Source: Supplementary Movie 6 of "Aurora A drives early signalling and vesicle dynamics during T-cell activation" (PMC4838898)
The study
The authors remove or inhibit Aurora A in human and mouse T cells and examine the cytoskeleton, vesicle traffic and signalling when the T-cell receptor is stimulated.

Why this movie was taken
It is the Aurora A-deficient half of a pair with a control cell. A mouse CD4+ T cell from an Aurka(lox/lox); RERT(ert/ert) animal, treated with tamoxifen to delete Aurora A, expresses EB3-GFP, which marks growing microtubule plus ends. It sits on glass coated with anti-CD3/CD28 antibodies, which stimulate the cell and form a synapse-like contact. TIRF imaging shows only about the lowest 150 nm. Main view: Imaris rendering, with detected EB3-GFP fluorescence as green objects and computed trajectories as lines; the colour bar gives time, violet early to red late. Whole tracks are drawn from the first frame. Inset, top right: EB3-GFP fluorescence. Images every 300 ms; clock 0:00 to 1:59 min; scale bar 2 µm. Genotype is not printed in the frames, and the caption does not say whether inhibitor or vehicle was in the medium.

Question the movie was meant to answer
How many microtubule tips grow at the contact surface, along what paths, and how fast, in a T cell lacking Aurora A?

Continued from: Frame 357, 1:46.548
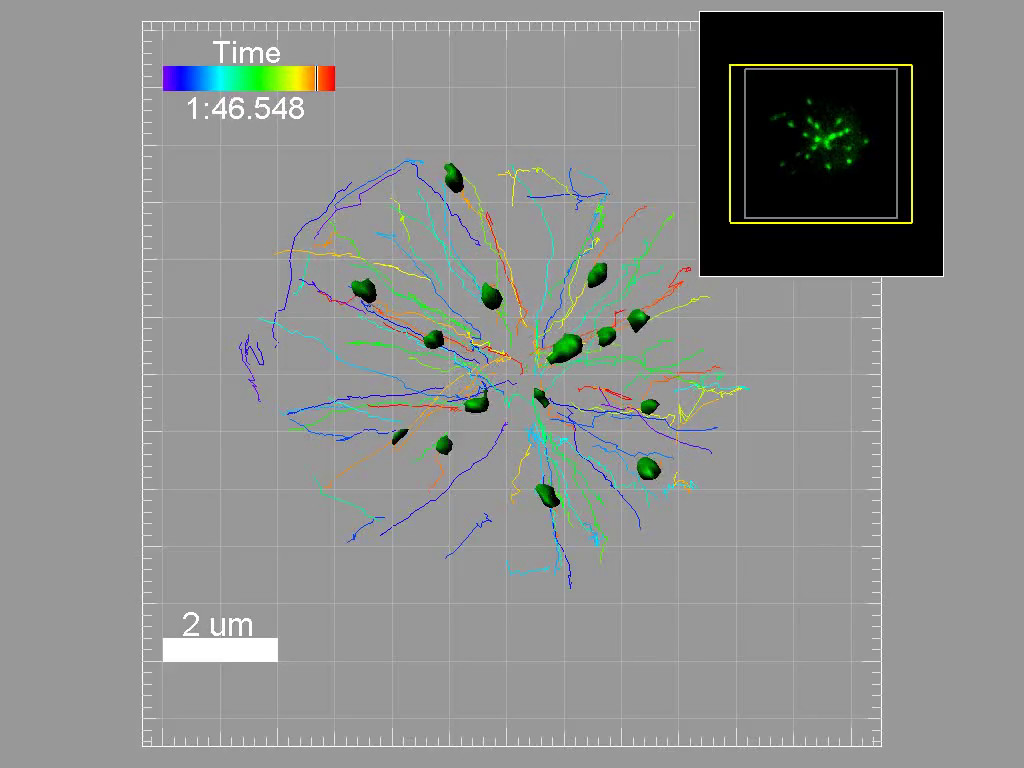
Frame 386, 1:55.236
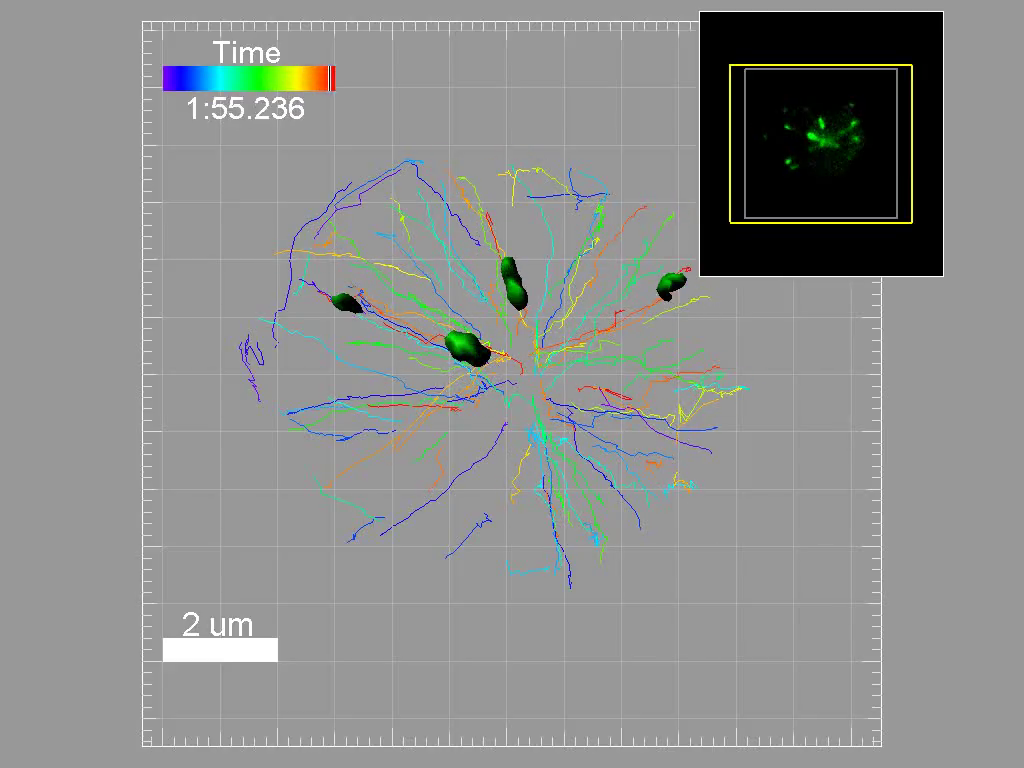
The broad renewal is short-lived: many of its tips finish at the periphery, while the centrosomal region stays bright. Detected tips fall in steps, from about fifteen to ten or eleven by 1:49, abruptly to five near 1:51, then to four at 1:55 after brief partial recoveries. The fluorescence falls less, from about twenty-one EB3 spots to thirteen near 1:52 and back to about fifteen, so part of the loss is detection. One radial tip extends 1.4 µm at about 0.25 µm/s and another 0.75 µm at 0.18 µm/s before each leaves the rendering toward the edge. A signal from the central chain runs nearly 1.9 µm at 0.33 µm/s, then stalls at the margin while keeping its EB3, probably a pause at the cortex. Another tip drops out briefly, returns almost in place and grows on at about 0.2 µm/s.

One half of the contact now has no rendered tips. The inset retains a distinct spot on one flank there but otherwise mainly haze, so growth probably declined, though loss from the TIRF layer could contribute.

Opposite, a nearly vanished spot becomes a two-lobed signal and a large EB3 cluster appears about 1 µm from the centre, probably several tips starting another outgrowth.

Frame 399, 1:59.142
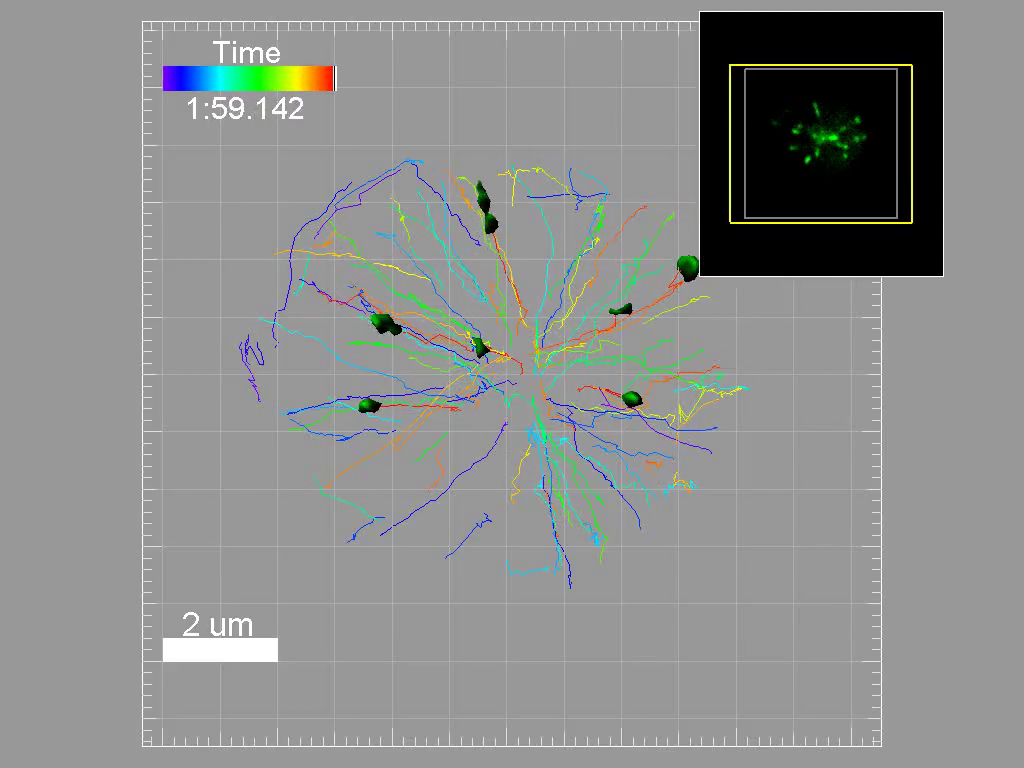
The centrosomal region starts another outgrowth, lifting detected tips from four to seven as the recording ends. The large EB3 cluster resolves into a compact tip growing at about 0.4 µm/s, while a second tip emerges at the centre and follows at about 0.24 µm/s, supporting separate microtubules launched in succession. The two-lobed pair keeps its spacing and runs 1.3 µm toward the edge at 0.33 µm/s. On the opposite flank a signal becomes double, then only its leader remains. Another tip appears about 1.5 µm out and grows at about 0.4 µm/s, probably after rescue or entry into view. An older edge tip disappears.

Distinct, mostly unrendered spots return to the inset in the half that had looked hazy, so its decline was brief.

Overall, without Aurora A this cell keeps a radial array supplied from its centre. Averaged over their whole paths, tips advance at a median of about 0.2 µm/s, half of them between 0.15 and 0.25, with shorter runs at 0.3–0.5. Tips in the companion control cell move at the same median speed but are two to three times as many, so this pair points to fewer growing tips rather than slower ones, within the limits of one cell each.

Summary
In this stimulated CD4+ T cell, microtubules grow out from a centrosomal region close above the antibody-coated contact. EB3-GFP marks each tip only while it polymerises, so spots appear, travel and vanish within seconds. From 0:00 to 0:20, tips fanned outward and some bent along one margin, while new growth kept pace with losses. Between 0:20 and 0:50, the centrosomal region supplied different sectors in spurts, with a short real trough near 0:28. A broader wave reached about eleven detected tips near 1:01 and arrived at the outer contact by 1:08. The rendering fell to one object at 1:20, but the fluorescence then held nearly twenty EB3 spots, so this was a failure of detection, not of growth. The fluorescence reached its own low near 1:33, when the centre dimmed to under half. It refilled by 1:47 (about fifteen rendered, twenty in the inset), thinned by 1:52 and was launching new tips at 1:59. Most rendered tips were lost near the periphery, yet for about four in ten losses EB3 persisted in the inset. Clear disappearances fit pauses, catastrophe at the cortex or exit from the TIRF layer. Similarly, of the spots first rendered well away from the centre, about four in ten were already visible in the inset; the others suggest rescue or entry into view.

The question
Usually four to eleven tips were rendered at once (mean about eight), while the inset held about twelve to twenty, so the objects are a strong undercount and their swings are not a reliable measure of growth. About 120 rendered paths last 2 s or longer; most radiate from the centre and a few follow the margin. Tips advanced at a median of about 0.2 µm/s over their whole paths (half between 0.15 and 0.25), with runs at 0.3–0.5 and a fastest of about 0.7.

Measured the same way, the companion control cell shows about nineteen rendered objects on average and about 350 paths, also at a median of 0.2 µm/s. Its inset has roughly twice as many EB3 spots early on, though it fades more by the end. This pair therefore suggests that without Aurora A fewer microtubules grow at the contact, at normal speed and still in a radial pattern. The control contact is wider (about 9.5 against 7–8 µm), brightness and detection may differ between the films, and each condition is one cell, so the size of the deficit needs many cells.

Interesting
1. Outgrowth came in broad waves near 1:01 and 1:47, with a dim centre near 1:33. This could reflect coordinated release from the centrosome, or the array moving in and out of the TIRF layer. Confidence is low: there are only two waves, and rendered counts follow the fluorescence poorly. Longer movies with a centrosome marker, a membrane marker and volumetric imaging would separate these.

2. Tips often advanced in close file along one route (0:12–0:15, 1:01, 1:20, 1:47). New microtubules may follow older ones or branch from them. I am fairly confident of separate tips, but not of the mechanism. Tubulin and EB3 could be imaged together at super-resolution, with augmin or γ-tubulin depleted.

3. Some tips kept EB3 while standing at the edge for seconds, and a few then resumed. In Jurkat T cells the kinesin KIF21B makes tips pause, often before catastrophe [PMC7817182]; whether it acts here is a guess. The late tracks stop short on one side, but the inset still shows EB3 out to about 5 µm there, so this does not show that the contact retracted. Imaging EB3 with tubulin and a membrane marker would tell pausing ends from ends leaving the TIRF layer.

